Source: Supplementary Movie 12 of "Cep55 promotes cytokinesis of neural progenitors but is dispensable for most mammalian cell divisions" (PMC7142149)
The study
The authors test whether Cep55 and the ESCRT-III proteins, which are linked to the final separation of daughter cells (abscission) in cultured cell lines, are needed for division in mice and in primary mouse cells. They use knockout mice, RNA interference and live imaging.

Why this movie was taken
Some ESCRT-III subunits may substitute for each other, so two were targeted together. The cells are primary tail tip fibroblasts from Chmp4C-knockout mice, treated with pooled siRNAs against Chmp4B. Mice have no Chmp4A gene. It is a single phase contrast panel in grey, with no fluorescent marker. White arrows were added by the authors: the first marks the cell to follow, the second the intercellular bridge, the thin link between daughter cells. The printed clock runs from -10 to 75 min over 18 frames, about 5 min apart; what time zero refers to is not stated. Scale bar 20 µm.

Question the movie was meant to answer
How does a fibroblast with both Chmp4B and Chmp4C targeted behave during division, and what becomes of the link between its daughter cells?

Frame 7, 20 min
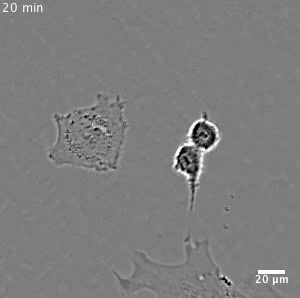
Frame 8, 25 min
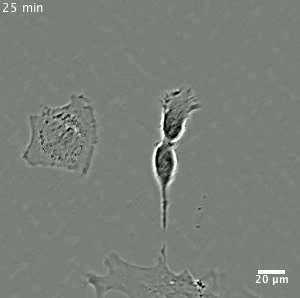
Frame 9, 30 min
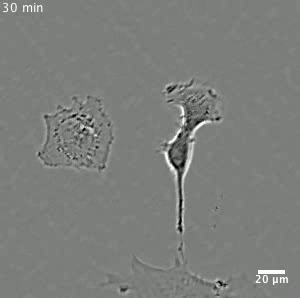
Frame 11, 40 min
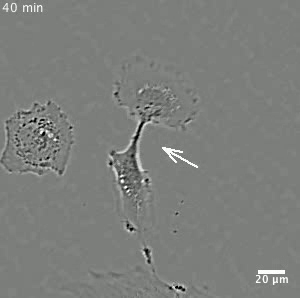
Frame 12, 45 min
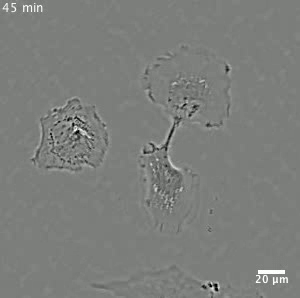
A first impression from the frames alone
The neck seems to widen after furrowing, then narrows again to a thin bridge: possible partial furrow regression and rescue. Seen: at 25 min a short narrow neck separates two ball-like or spindle-like daughters. At 30 and 35 min the link is a broad, grey, poorly bounded column, several times wider than the later bridge. By 40 min it is a cord about 2 µm wide. The notes explained the broad stage as overlap and argued against relaxation, because the lower daughter then pulled away. A later pull, however, does not exclude an earlier relapse. Inference: the contractile ring may close incompletely, slip back as the daughters respread and push together, and be rescued by the lower cell's traction. This would put the cell on the same path as the Movie 13 cell mentioned in the notes, whose daughters ran together, with a different ending. Alternatives are one daughter's lamella lying over a neck that stayed narrow, or halo masking the true width at 20-25 min.

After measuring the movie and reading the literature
Neck thins late; earlier widening is not shown
In one dividing cell the link between the daughters looks pinched, then broad, then thin, but its measured outline changes by only about a pixel before it thins, so a slip-back of the pinch is not shown and a changing optical halo as the cells flatten is the likelier reason.

First, what is missing: no membrane label or depth stack exists for this movie, so the true neck width at 20-25 min cannot be tested. This is one cell.

A dividing fibroblast pinches in two, then its daughters flatten and crawl apart, leaving a thin bridge. The first reader suspected that the pinch slipped back at 30-35 min before being rescued.

The broad waist at 30-35 min and the cord at 40 min are real. A narrower neck beforehand is not established. The distance between lateral halos is 11.5, 8.5, 9.4, 8.1, 4.1 and 3.6 µm from 20 to 45 min. The supposed widening is 0.9 µm, about one pixel; the clear change is the halving from 35 to 40 min. At 20-25 min a bright bar crosses the neck; it is gone at 30 min. The rough distance between the daughter bodies rises at every step, 25.6 to 50.4 µm.

Some readings go against me. Inner edges nominally widen from 4.6 to 6.5 µm, the 25 and 30 min outer ranges do not overlap, and the bar is only modestly brighter than background.

Four other cells could be compared. Two of four, including the one control-siRNA cell, pass through a broad contact before a thin bridge; two, sampled every 10 min, do not. A nominal rise also occurs in the one wild-type cell, 2.8 to 4.1 µm, which separates, and weakly in the control-siRNA cell. So neither the broad stage nor a rise of this size marks loss of Chmp4B and 4C. The measure can see re-widening: it rises from 3.7 to 5.7 µm in the Movie 13 cell, whose daughters later merge.

The best reading, about 80%, is ordinary narrowing: rounded cells flatten, halos fade, an edge may overlie the neck, and separation thins it. Thinning by respreading daughters is established, and ESCRT-free traction separation is known in human fibroblasts. That the apparent widening is optical is my inference.

The paper files this cell under "Separated", showing the 25 and 40 min frames. It counts terminal furrow regression, reduced on co-depletion, and Supplementary Fig. 14c shows terminal cases only. I found no rescued relapse or neck-width plot. Figure and movie clocks differ by two for these frames.

A brief true relapse under the halo is not excluded, about 7%, because halo crests are only an upper bound.

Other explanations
1. Lamella over a neck that stayed narrow (about 25%, counted inside the 80%). For: Movie 11 at 30-40 min looks like overlapping edges; a paler patch lies across the neck at 30 and 35 min. Against: the 30-min waist is dark and has firm lateral halos.
2. True partial furrow regression, then rescue (about 8%). For: nominal inner-width rise and non-overlapping outer ranges; real re-widening happens in Movie 13. Against: about one pixel of outline change, bodies always separating, broad stage in a control.
3. Splice, repeat or drift (under 2%): a check shows distinct frames, and widths do not depend on field position.
4. Effect of losing Chmp4B/4C (about 2%, part of rival 2): broad stage in the control-siRNA cell too; the paper counts fewer furrow regressions after co-depletion.
The remainder, about 10%, is undecidable from this movie.

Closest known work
PMC7142149 (source, opened): same cell; scores terminal regression and failure, not a rescued relapse.
PMC5823655 (opened): nearest biology. Human fibroblasts separate by traction without ESCRT, and the furrow can regress only before late ingression. Same: traction-driven fibroblast separation. Differs: suspension-treated human cells; no transient widening in the passages read.
PMC9730121 (opened), review: respreading daughters pull on and thin a bridge first 1.5-2 µm wide; cites this paper's movies.
PMC3909275 (opened), HeLa: the furrow closes to a 1.89 µm collar that narrows to 1.44 µm. Differs: cell type and resolution.
Searches for reopened or rescued furrows gave no closer title. Left as new: nothing established; only an untested possibility.

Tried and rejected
Innermost-crest width gave 3.3 µm at 35 min by locking on internal texture; replaced by outermost crests plus hand reading. Inner-edge width is not trusted at 20-25 min because of the bar, though it speaks against my reading. Movie 11 has no halo at 35 min and only 5/15 valid settings at 40 min, so that control is partly judged by eye. Movie 14 was tried as a finer time series; the images repeat in runs. Axis-grey profile at 40 min missed the cord and is not used. Centroids come from a contrast mask that includes lamella and are rough. Movies 4 and 5 measured with the same code: 2.8 then 4.1 µm; 8.0, 6.1, 6.1 µm.

